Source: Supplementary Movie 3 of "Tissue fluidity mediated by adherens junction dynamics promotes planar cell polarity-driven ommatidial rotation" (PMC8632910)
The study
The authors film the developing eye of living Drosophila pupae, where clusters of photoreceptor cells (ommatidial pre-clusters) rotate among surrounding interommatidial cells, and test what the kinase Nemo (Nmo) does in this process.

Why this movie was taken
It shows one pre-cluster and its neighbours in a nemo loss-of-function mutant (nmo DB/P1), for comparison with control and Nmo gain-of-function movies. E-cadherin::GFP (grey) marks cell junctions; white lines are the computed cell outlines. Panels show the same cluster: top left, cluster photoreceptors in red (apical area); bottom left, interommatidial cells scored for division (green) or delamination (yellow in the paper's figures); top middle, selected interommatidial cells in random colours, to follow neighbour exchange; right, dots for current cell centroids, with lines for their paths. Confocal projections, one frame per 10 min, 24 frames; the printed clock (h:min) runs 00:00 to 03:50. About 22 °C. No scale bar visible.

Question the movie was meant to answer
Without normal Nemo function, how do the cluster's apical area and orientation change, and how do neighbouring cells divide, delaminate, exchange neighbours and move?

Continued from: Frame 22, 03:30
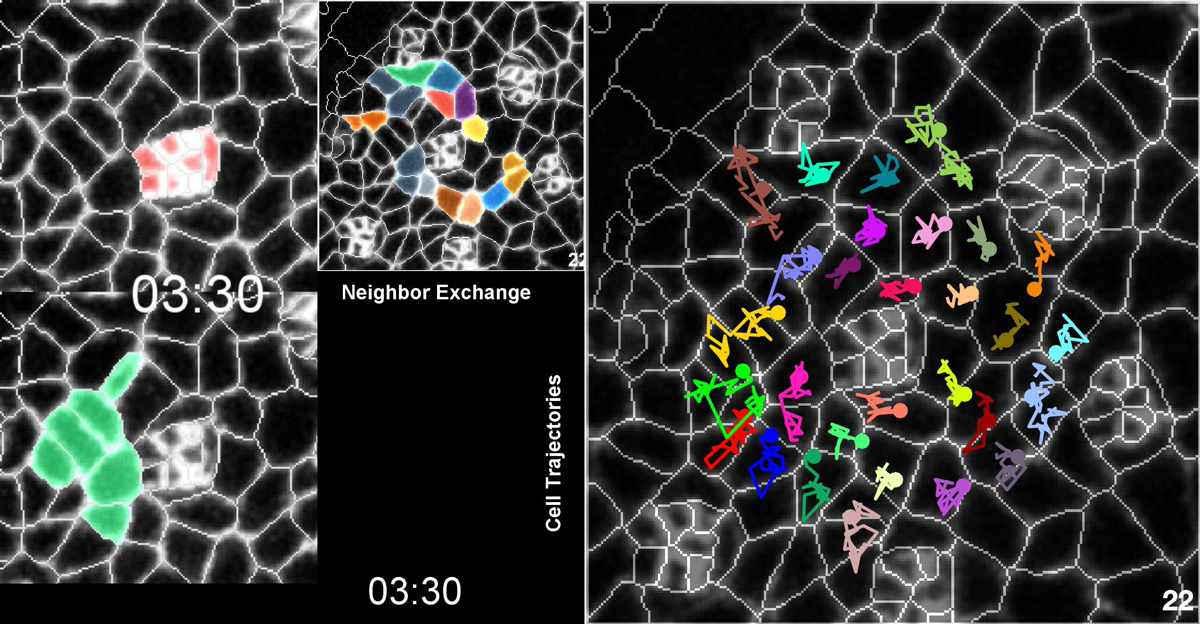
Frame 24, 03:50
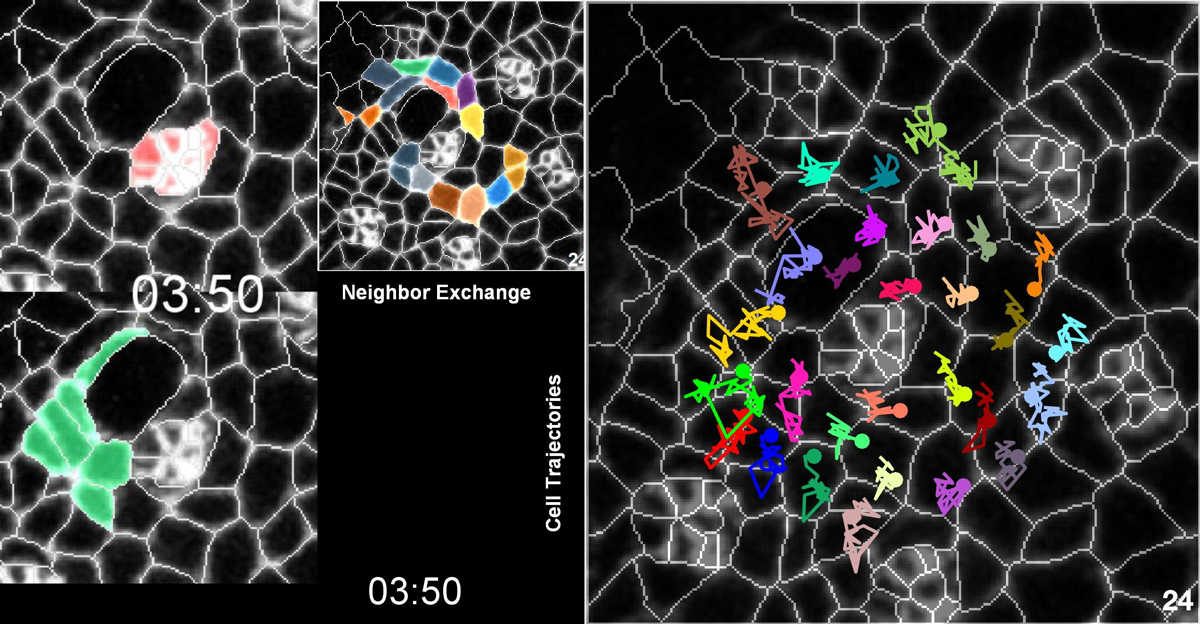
One more interommatidial cell beside the cluster, not scored for division, probably enters mitosis as the movie ends. Between 03:40 and 03:50 its apical face balloons into a smooth, rounded profile about three times its former area. The sheet stays closed around it, though E-cadherin is weaker along its border, as at the 02:50 rounding. Cleavage is not seen, so division is inferred from the earlier roundings.

Its neighbours yield: the third divider's outlying daughter, which had widened again by 03:40, bends into a crescent along the swollen cell, and nearby family and ring cells flatten. That reopening weakens the early delamination I considered at 03:30, since squeezing explains the narrowing better. The swollen cell again touches the second divider's larger daughter, separating the third family from the cluster.

The photoreceptor cluster holds its small size at 03:40, then rounds on one side and skews against the swelling cell, so its stronger final tilt, about 25°, is probably partly local distortion. Over 3 h 50 min it stays cohesive and loses about half its apical area while more cells probably join it, yet shows no large turn. Neighbours keep dividing, but their paths stay short and uncoordinated, with no scored delamination and only local contact changes beside the cluster.

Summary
The developing eye is an E-cadherin-joined epithelium in which photoreceptor clusters must turn by remodelling their contacts with interommatidial neighbours. Here, with Nemo function reduced, the cluster stays cohesive and contracts steadily, to about 70% of its starting apical area by 01:40 and just under half by 03:50. At the same time it assembles. A second pair of cells, probably R1 and R6 by position, gains strong E-cadherin contacts from 01:30 to 02:10, which turns the stacked R2/R5 contacts into a star around the probable R8. A further outer cell, in the place of R7, may be joining from about 03:10.

Interommatidial cells divide throughout. Ring cells and outlying cells divide from 00:20, and the three scored cells divide by 01:10, 01:40 and 03:00, leaving six persistent daughters. Each mitotic cell swells, probably through internal pressure and cortical tension, then cleaves within the closed sheet, squeezing neighbours that later reopen. An unscored cell beside the cluster swells at 03:50, probably in mitosis.

The cluster tilts when neighbours swell (02:50, 03:50), and a slant of about 15° persists between these events. Neighbour paths remain short and back-and-forth, strongly influenced by nearby divisions.

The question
The movie answers partly. The cluster's apical area falls by about half. By the same measurement, the paper's control cluster falls to about two thirds by 03:30, whereas the Nmo gain-of-function cluster stays near its starting area, so reduced Nemo has not prevented constriction; the clusters differ in starting composition, so these rates are only a rough guide. Orientation changes little: the R2/R5 line straightens by roughly 20° in the first 20 min, then holds, and the outline slants by about 15° from 02:50, with more at 03:50 that neighbouring mitosis may exaggerate. Slow, weak rotation is not excluded.

Neighbours divide often. None is scored as delaminating, whereas the control movie marks some neighbours for delamination. The followed ring keeps its order apart from divisions, but cells touching the cluster do exchange contacts around cleavages (01:10, 03:00), sometimes reversibly. Paths show no coherent circulation. These features fit the under-rotation known in nemo mutants (PMC5967807), but one cluster per genotype cannot show that Nemo loss causes them.

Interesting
First, mitotic neighbours deform the cluster (02:50, 03:50), and some slant outlasts the cleavage (03:00–03:40). Mitotic pressure might bias cluster orientation. The deformation is clear, but a lasting effect is uncertain. Block division with a temperature-sensitive string (Cdc25) allele and measure angles, or ablate junctions around rounded cells to measure tension.

Second, the cluster probably recruits R1 and R6 and tightens while turning little, and neighbouring clusters also become star-like by 03:50. In the control movie R1/R6 join at 1:30, much as here. Assembly and constriction may therefore be separable from rotation. I am moderately sure, because cell identity is judged only by position. Image a Bar or seven-up reporter with E-cadherin, and measure R2/R5 angle against recruitment stage in many mutant and control clusters.

Third, the second divider's daughters start with very unequal apical areas (01:40), yet the smaller, almost closed at 01:50, reopens by 02:30. New junctions probably redistribute tension, letting squeezed cells avoid extrusion. The recovery is clear, but the mechanism is a guess. Image cell volume in three dimensions, with myosin, and cut the new junctions.

